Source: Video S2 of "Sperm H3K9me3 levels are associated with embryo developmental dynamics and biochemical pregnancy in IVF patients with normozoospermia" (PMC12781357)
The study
The authors measure a histone mark, H3K9me3, in surplus sperm from men with normal semen values, and compare it with time-lapse records of the embryos from the same IVF cycles and with treatment outcome.

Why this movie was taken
It is one of four example videos illustrating how the authors sort zygotes by the behaviour of nucleolar precursor bodies (NPBs), structures inside the pronuclei. It shows one human zygote from routine IVF, cultured in an EmbryoScope time-lapse incubator. No fluorescent marker is described; the image is greyscale, a single panel, labelled Well 16. The sperm H3K9me3 level for this zygote is not given. The printed clock runs from 19.8 h to 23.7 h over 23 frames, about 10 to 11 min apart on average, although the methods state an image every 15 min. The clock's zero point is not stated. No scale bar.

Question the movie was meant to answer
Where do the NPBs lie within the pronuclei, relative to the junction between the two pronuclei, and does their arrangement change over time?

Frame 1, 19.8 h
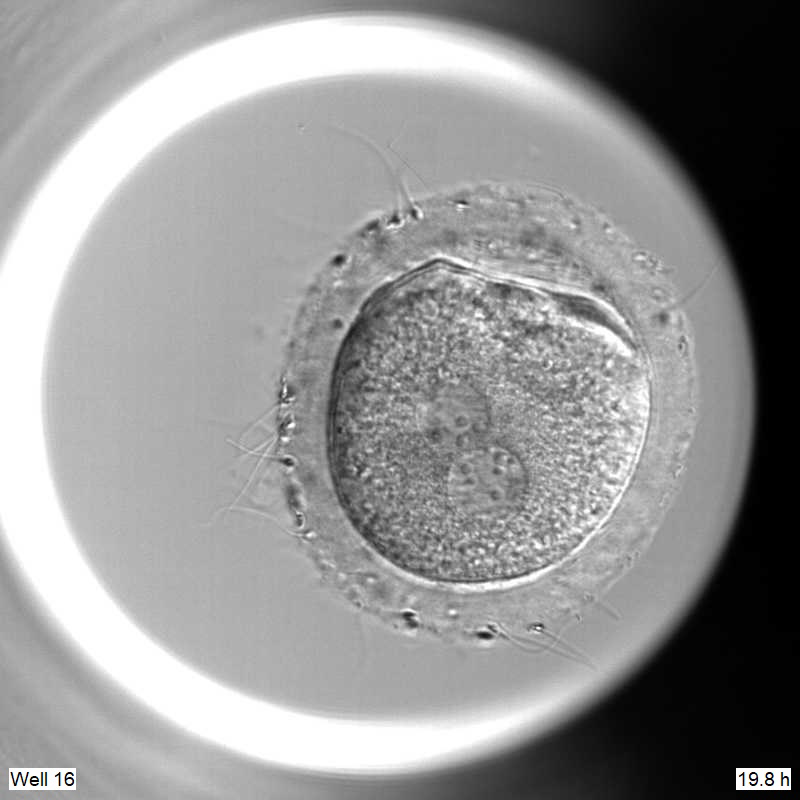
This human zygote holds its two parental genomes in separate, abutting pronuclei near the middle of the cell, so fertilisation is well established but the pronuclear membranes have not yet broken down. Sperm heads with trailing tails are still stuck to the zona pellucida, which fits insemination by mixing eggs and sperm. The zygote nearly fills the zona, leaving a narrow crescent of perivitelline space where a flattened polar body may lie, though I can't identify one with confidence.

Each pronucleus contains several small, round NPBs: compact protein bodies that are not yet working nucleoli and, in other studies, serve as anchors for pericentromeric heterochromatin. Work on human and bovine zygotes shows that chromatin and NPBs gather toward the pronuclear junction, helped by dynein, microtubules and nuclear pores [PMC12733754], and that this clustering aids accurate chromosome segregation at the first mitosis. H3K9me3 marks such heterochromatin, hence the interest in sperm levels, but this movie cannot show the mark.

At 19.8 h the arrangement is unequal, though both sets already lean toward the junction. One pronucleus has its visible NPBs in the half facing its partner, leaving its far half clear. The other has about six: five lie in the junction-facing half but at very different depths, and one lies beyond the middle. Without a marker, I can't say which is paternal. The test is whether this loose set gathers at the junction.

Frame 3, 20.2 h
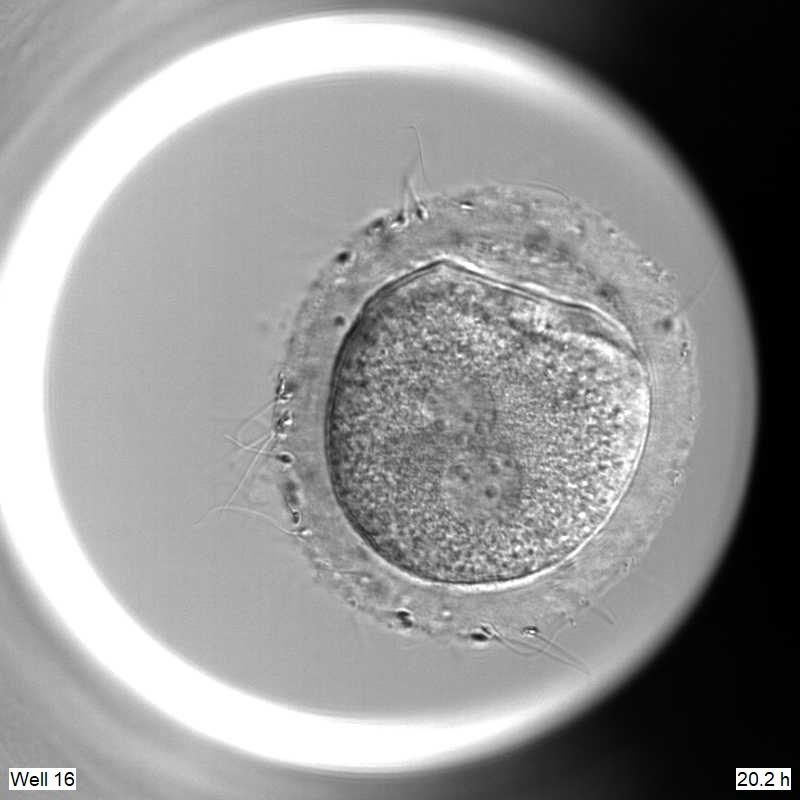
The zygote turns its joined pronuclei inside the cytoplasm over these roughly 24 minutes: the line through the two pronuclei swings by about 10 degrees, while the zona with its bound sperm turns by only about one. Cytoplasmic flow or the microtubules between the pronuclei probably turns the pair.

The NPBs shift without completing a gathering at the junction. The pronucleus with the clear far half still holds its visible NPBs on the side toward its partner. In the other, most NPBs stay in the junction-facing half at mixed depths, and one large, prominent NPB stays deep, near the centre, so the two genomes are still unequally arranged. Because the pair is turning, and focus may change too, these small displacements can't be read as directed transport inside a pronucleus.

At the cell edge, the perivitelline crescent lengthens along the zona and granular material becomes clearer beside it. The cortex may be drawing back locally, or a polar body may be coming into view. Tails of some zona-bound sperm change posture between frames, suggesting residual motility.

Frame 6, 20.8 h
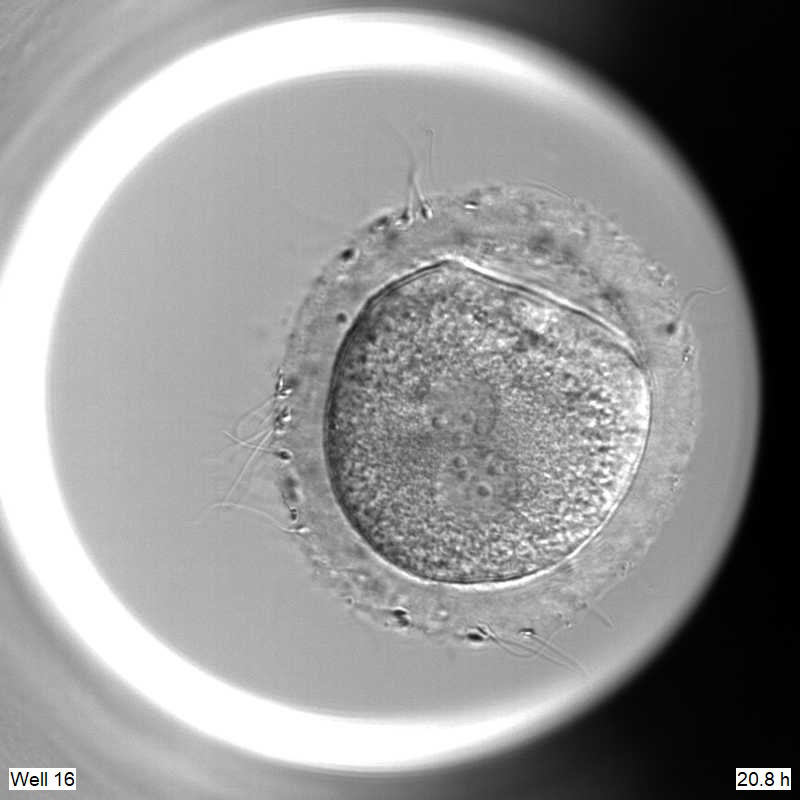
Both pronuclei persist, and neither set of NPBs has finished gathering at the junction. One pronucleus keeps its visible NPBs mostly in the half facing its partner. In the other, several sit toward the junction, but one prominent NPB stays near the centre, a little over half a pronuclear diameter from the junction, no nearer than at 20.2 h. The pair turns only a few degrees more, so the main swing was early.

The clearest change is at the cell edge. The clear pocket beneath the zona fills with faintly granular material along most of its length, leaving only a thin smooth wedge at one end, and the zona's inner contour there sinks inward and flattens. The crescent's earlier lengthening was therefore not a lasting retraction. Cortical relaxation or cytoplasmic movement probably filled the pocket, though a polar body shifting out of focus is possible.

On the side of the cell nearest this pocket, coarse peripheral granules lie in short rows outside a finer-grained zone around the pronuclei. At the flank the rows point inward, but away from it they stay parallel rather than fanning out around the pronuclei, so a radial microtubule array does not simply explain them. Microtubules may still keep coarse organelles out of the central zone, but the imaging probably accentuates the row direction.

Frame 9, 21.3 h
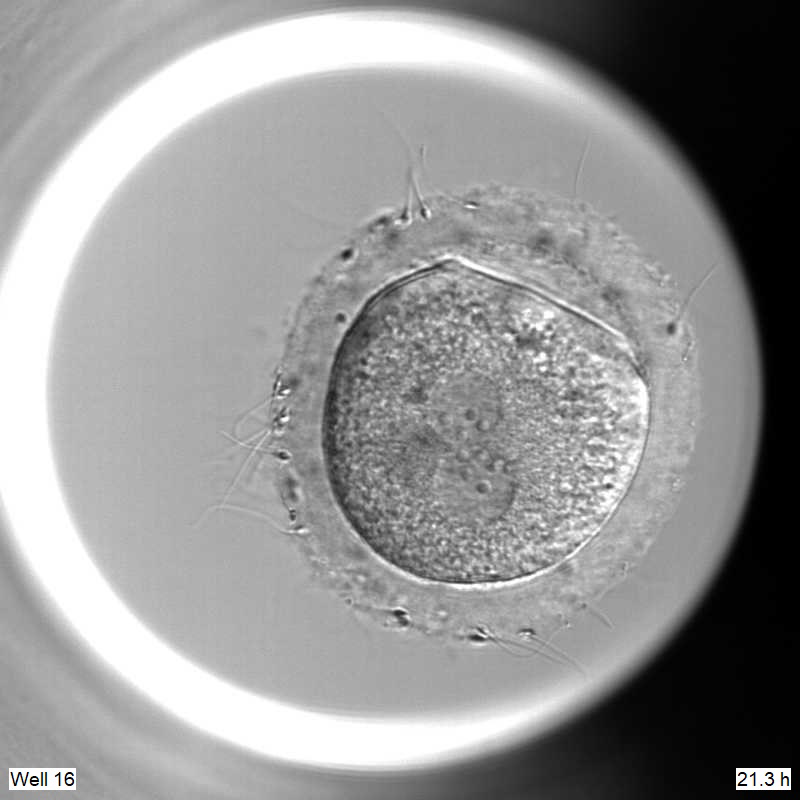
The loosely arranged set of NPBs is now moving toward the pronuclear junction, though its gathering is still incomplete. In that pronucleus, several NPBs come to lie in a loose row just inside the side facing its partner, while one prominent NPB lags behind, nearer the centre, and has hardly moved since 20.2 h. The partner keeps its NPBs in its junction-facing half, so the two genomes are more alike in arrangement than at the start. The row persists over the last two images, which favours real repositioning over a single focus change, although some NPBs could have come into focus. If these NPBs carry pericentromeric chromatin, as in other zygotes, dynein and microtubules acting across the nuclear envelope are probably pulling it toward the junction; the laggard may be less strongly coupled.

Both pronuclei remain intact. At the shoulder of the cell, the thin smooth wedge between granular cytoplasm and zona persists, and the zona's inner contour beside it has straightened. The coarse peripheral granules and their parallel rows persist, so the division into coarse periphery and fine perinuclear zone is stable over this half hour.

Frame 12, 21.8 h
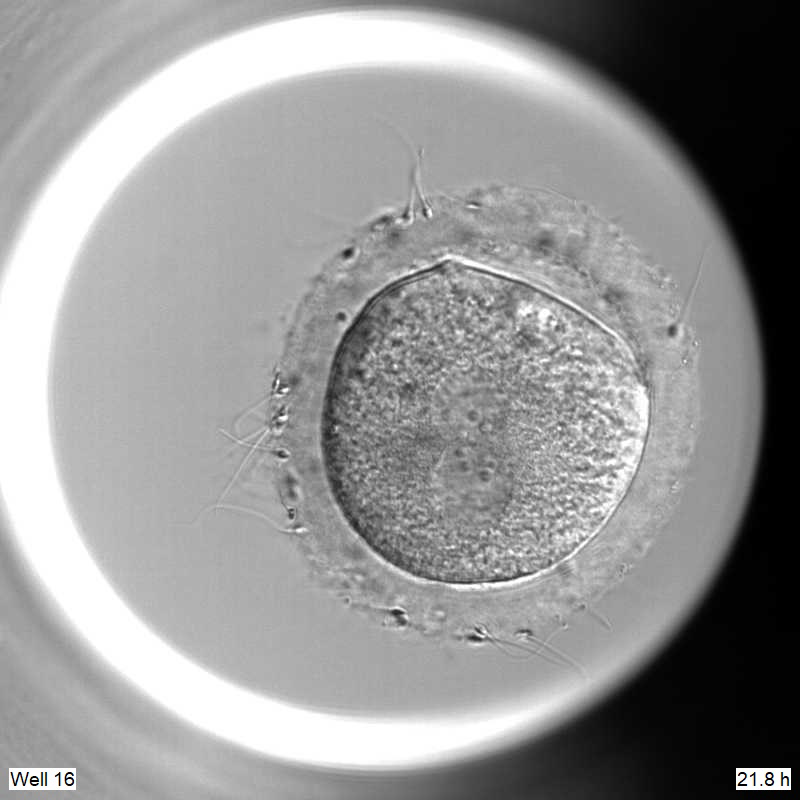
The lagging NPB is now catching up, so the loosely arranged pronucleus moves closer to a junction-facing arrangement. Over about half an hour, this NPB travels roughly a sixth of the pronuclear diameter, leaves the central region and closes on its neighbours, which stay near the partner pronucleus. The far edge of the pronucleus does not follow it, and the pair of pronuclei has nearly stopped turning, so movement within the nucleus explains this better than the whole pronucleus sliding. The gathering is still loose: the NPBs form a small group rather than a single row along the envelope.

The partner pronucleus keeps its visible NPBs in its junction-facing half with little net change, suggesting they are held there. The laggard's delay now looks like a late start rather than absent coupling, probably through chromatin linked to dynein and microtubules across the envelope, though neither is visible.

Both pronuclei remain intact, with distinct boundaries. The peripheral granule rows also persist, while the smooth wedge at the cell's shoulder fills almost completely, so the pocket under the zona has closed gradually.

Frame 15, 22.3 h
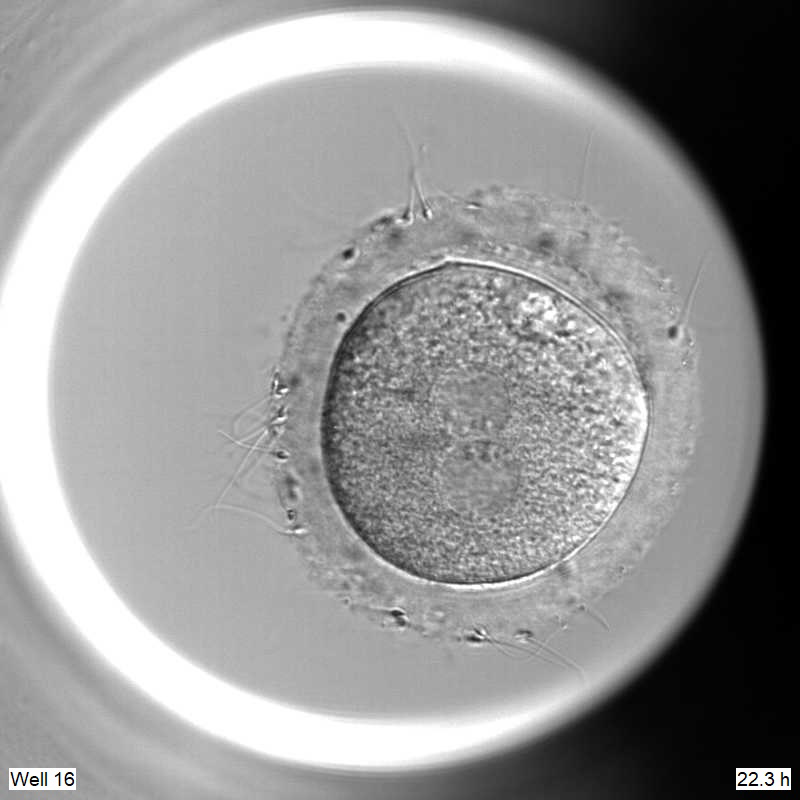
The initially loose pronucleus now brings its NPBs up to the junction: the group, including the former laggard, becomes a compact row just inside the envelope facing its partner. Most of this tightening comes after 22.0 h, since the group was still two or more NPBs deep then. The former laggard moves faster than before, covering about a quarter of the pronuclear diameter in this half hour against a sixth in the last. The far half of this pronucleus is left without visible NPBs, and its far edge moves much less than they do, again favouring movement inside the nucleus.

The partner's NPBs also sit closer to the junction, though they are fainter, so the two genomes now face each other in nearly matching arrangements. A focus change may exaggerate the neatness of the row, and later frames must show whether it holds. If pericentromeric chromatin travels with the NPBs, this probably places both parental chromosome sets near where the first spindle will assemble.

Both envelopes remain intact. The cell's flattened shoulder rounds outward and takes the zona's inner contour with it, while the peripheral granule rows stay about as marked as before.

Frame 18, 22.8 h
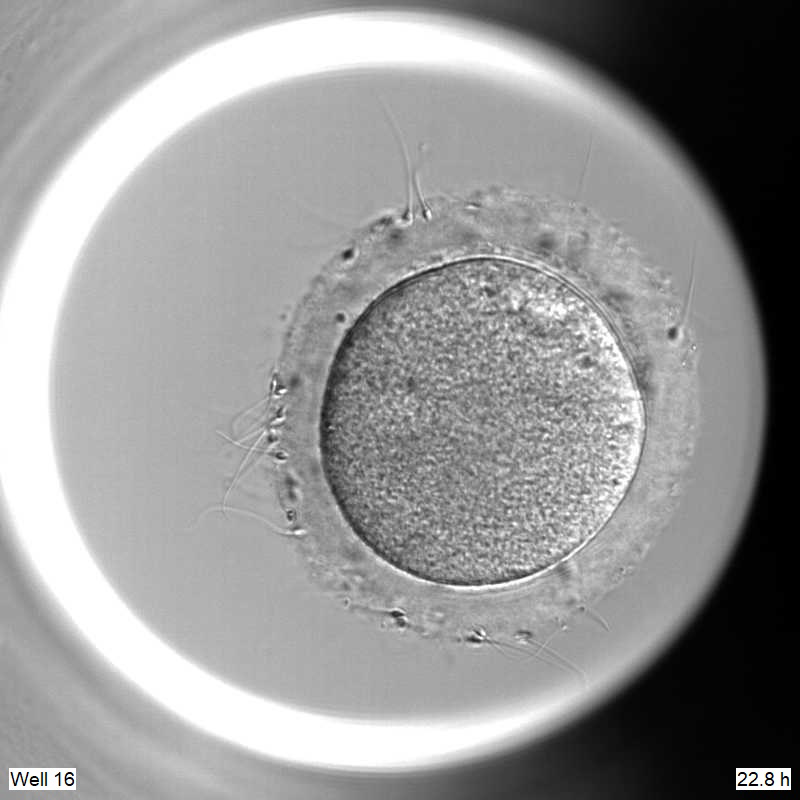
The zygote enters its first mitosis: both pronuclear envelopes break down almost together, and the parental genomes lose their separate compartments. The NPBs go first. By 22.5 h none can be made out, while the two pronuclei survive as smooth, blurred-edged areas; by 22.7 h only a faint trace remains, and at 22.8 h granular cytoplasm fills the site. The zona and bound sperm stay sharp, so defocus is an unlikely explanation. In other cells, CDK1–cyclin B drives this step by phosphorylating lamins and pore proteins, and NPBs dissolve as chromosomes condense.

The junctional row was thus the last NPB arrangement seen before breakdown, so its persistence can't be tested further. Spindle microtubules are probably now capturing chromosomes, though neither is visible.

The cell also rounds up, losing its pointed shoulder by 22.5 h, and its coarse peripheral granules largely blend into an even cytoplasm. Mitotic changes in cortical tension and microtubules probably cause both.

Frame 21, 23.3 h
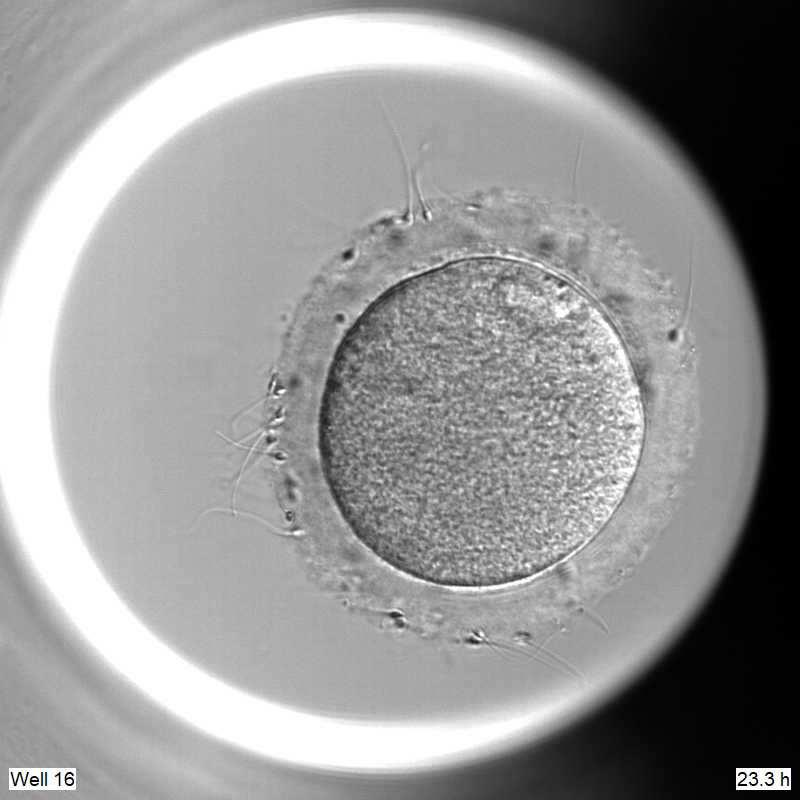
The zygote remains in mitosis, with its parental genomes still unenclosed: no pronuclei, NPBs or daughter nuclei can be seen through 23.3 h. The continued absence over about half an hour supports true envelope breakdown at 22.7–22.8 h rather than a brief loss of focus. The cell stays rounded against the zona, with no cleavage furrow. Its outline is slightly flat along one shoulder, a shape that has developed slowly since before breakdown and is too shallow to count as a furrow. In other human zygotes, the furrow appears a median of about 165 minutes after breakdown, with chromosomes taking about 135 minutes to align and start separating [PMC9643329]. A quiet outline is therefore expected here while the spindle probably gathers and aligns chromosomes; neither is visible.

The cytoplasm otherwise stays evenly fine-grained. It looks streaked at 23.2 h, but the streaks run the same way across the whole cell and the zona and fade by 23.3 h, so they are probably an imaging effect and not organelles realigning. The NPB question can't be taken further after breakdown.

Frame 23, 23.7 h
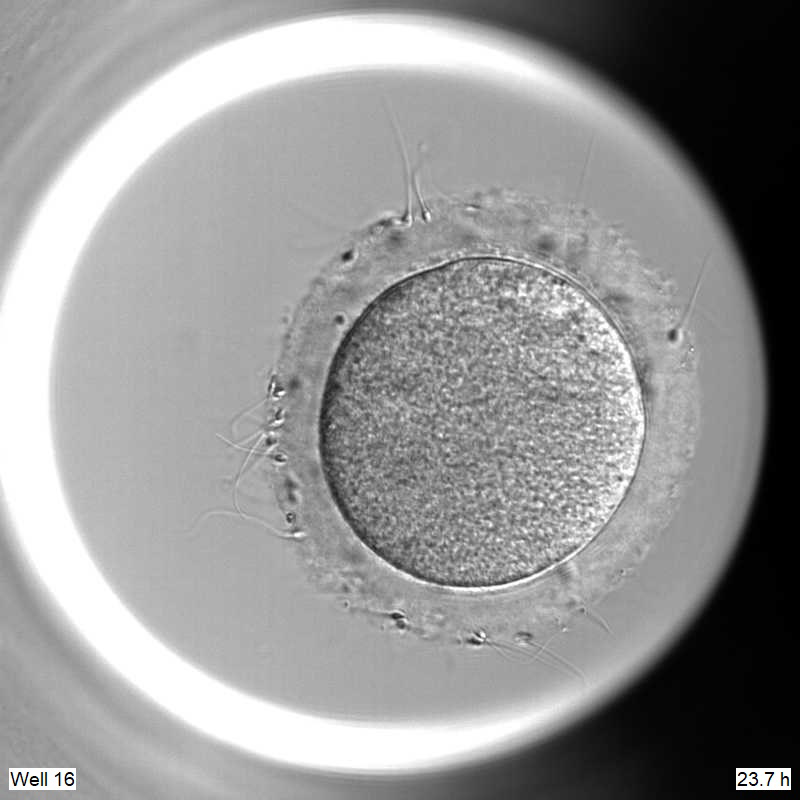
The zygote stays in its first mitosis to the end of the movie, about an hour after envelope breakdown: no furrow, daughter nuclei or NPBs appear, and the cell remains round. The spindle is probably still aligning chromosomes or holding them until all are attached, but it can't be seen, so the exact stage is unknown. The shallow flattening at one shoulder persists without deepening, so it is not a furrow.

Granules in the half of the cell that carried rows before breakdown again look lined up in short parallel rows at 23.5–23.7 h, about as strongly as they did then. Organelles may be re-sorting along microtubules or cytoplasmic flow, but the rows share the direction of the streaking at 23.2 h, so an imaging effect remains at least as likely.

On the NPB question, the arrangement did change: one pronucleus started with its NPBs spread over different depths, including one beyond the middle, and the other with them toward the junction; both faced the junction closely by 22.3 h, just before the NPBs vanished. Whether this helped chromosome segregation can't be judged, since the movie stops before cleavage.

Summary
This human zygote keeps its two parental genomes in abutting pronuclei until mitosis brings them together. NPBs are compact protein bodies that, in other studies, anchor pericentromeric heterochromatin, so their positions probably report where some of the chromatin lies. At 19.8 h one pronucleus held its visible NPBs in the half facing its partner, while the other had them at mixed depths, most in its junction-facing half and one beyond the middle. The joined pronuclei turned by about 20 degrees over the first two hours, mostly early, while the zona turned only about two. The loose set began lining up near the junction by 21.3 h, a lagging NPB closed in by 21.8 h, and a compact row formed by 22.3 h. Dynein and microtubules acting through nuclear pores probably moved them, as in other zygotes [PMC12733754], but none of these is visible here. NPBs could no longer be seen at 22.5 h, and the pronuclear outlines were lost at 22.7–22.8 h as the zygote entered its first mitosis and rounded up. It remained uncleaved at 23.7 h, with the spindle and chromosomes unseen.

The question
The movie answers the question partly. NPB arrangement did change, from unequal between the pronuclei (19.8 h) to both sets close to the junction (22.3 h). The clearest evidence is one prominent NPB. It stayed near the centre of its pronucleus until about 21.1 h, then crossed roughly a sixth of the pronuclear diameter by 21.8 h and a further quarter by 22.3 h, while the far edge moved much less. This favours movement inside the nucleus; the early turning of the whole pair does not explain it, because it was nearly over by then. The evidence is limited because each image shows a single focal plane, some NPBs may lie out of view, and the final row was seen only briefly before NPBs disappeared. The movie cannot identify the paternal pronucleus, reveal H3K9me3, or show whether the gathering improved chromosome segregation.

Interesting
The zygote lost its pointed shoulder by 22.5 h, before its pronuclear outlines had gone, and the zona's inner contour became rounder with it. Mitotic cortical tension or pressure may begin before envelope breakdown. I am confident of the shape change but not its cause; faster imaging of cortical myosin with stiffness measurements could test this.

NPBs faded while the pronuclear outlines remained (22.5 h). They may dissolve as chromosomes condense, before the envelope opens. I am moderately sure of the order, since focus affects contrast; labelled NPB protein, lamin and chromatin in z-stacks would test it.

The joined pronuclei turned well beyond the rotation of the zona, and most of the turn came before the lagging NPB set off. Microtubules between the pronuclei may first orient the pair and then draw chromatin to the junction, or cytoplasmic flow may turn it. I am confident of the turn within this focal plane, but not of its cause. Live microtubule and centrosome labels in donated research zygotes could separate these. The coarse granule rows near the cell edge are weaker evidence for microtubule sorting: they run parallel rather than radially, and part of their direction is probably an imaging effect.

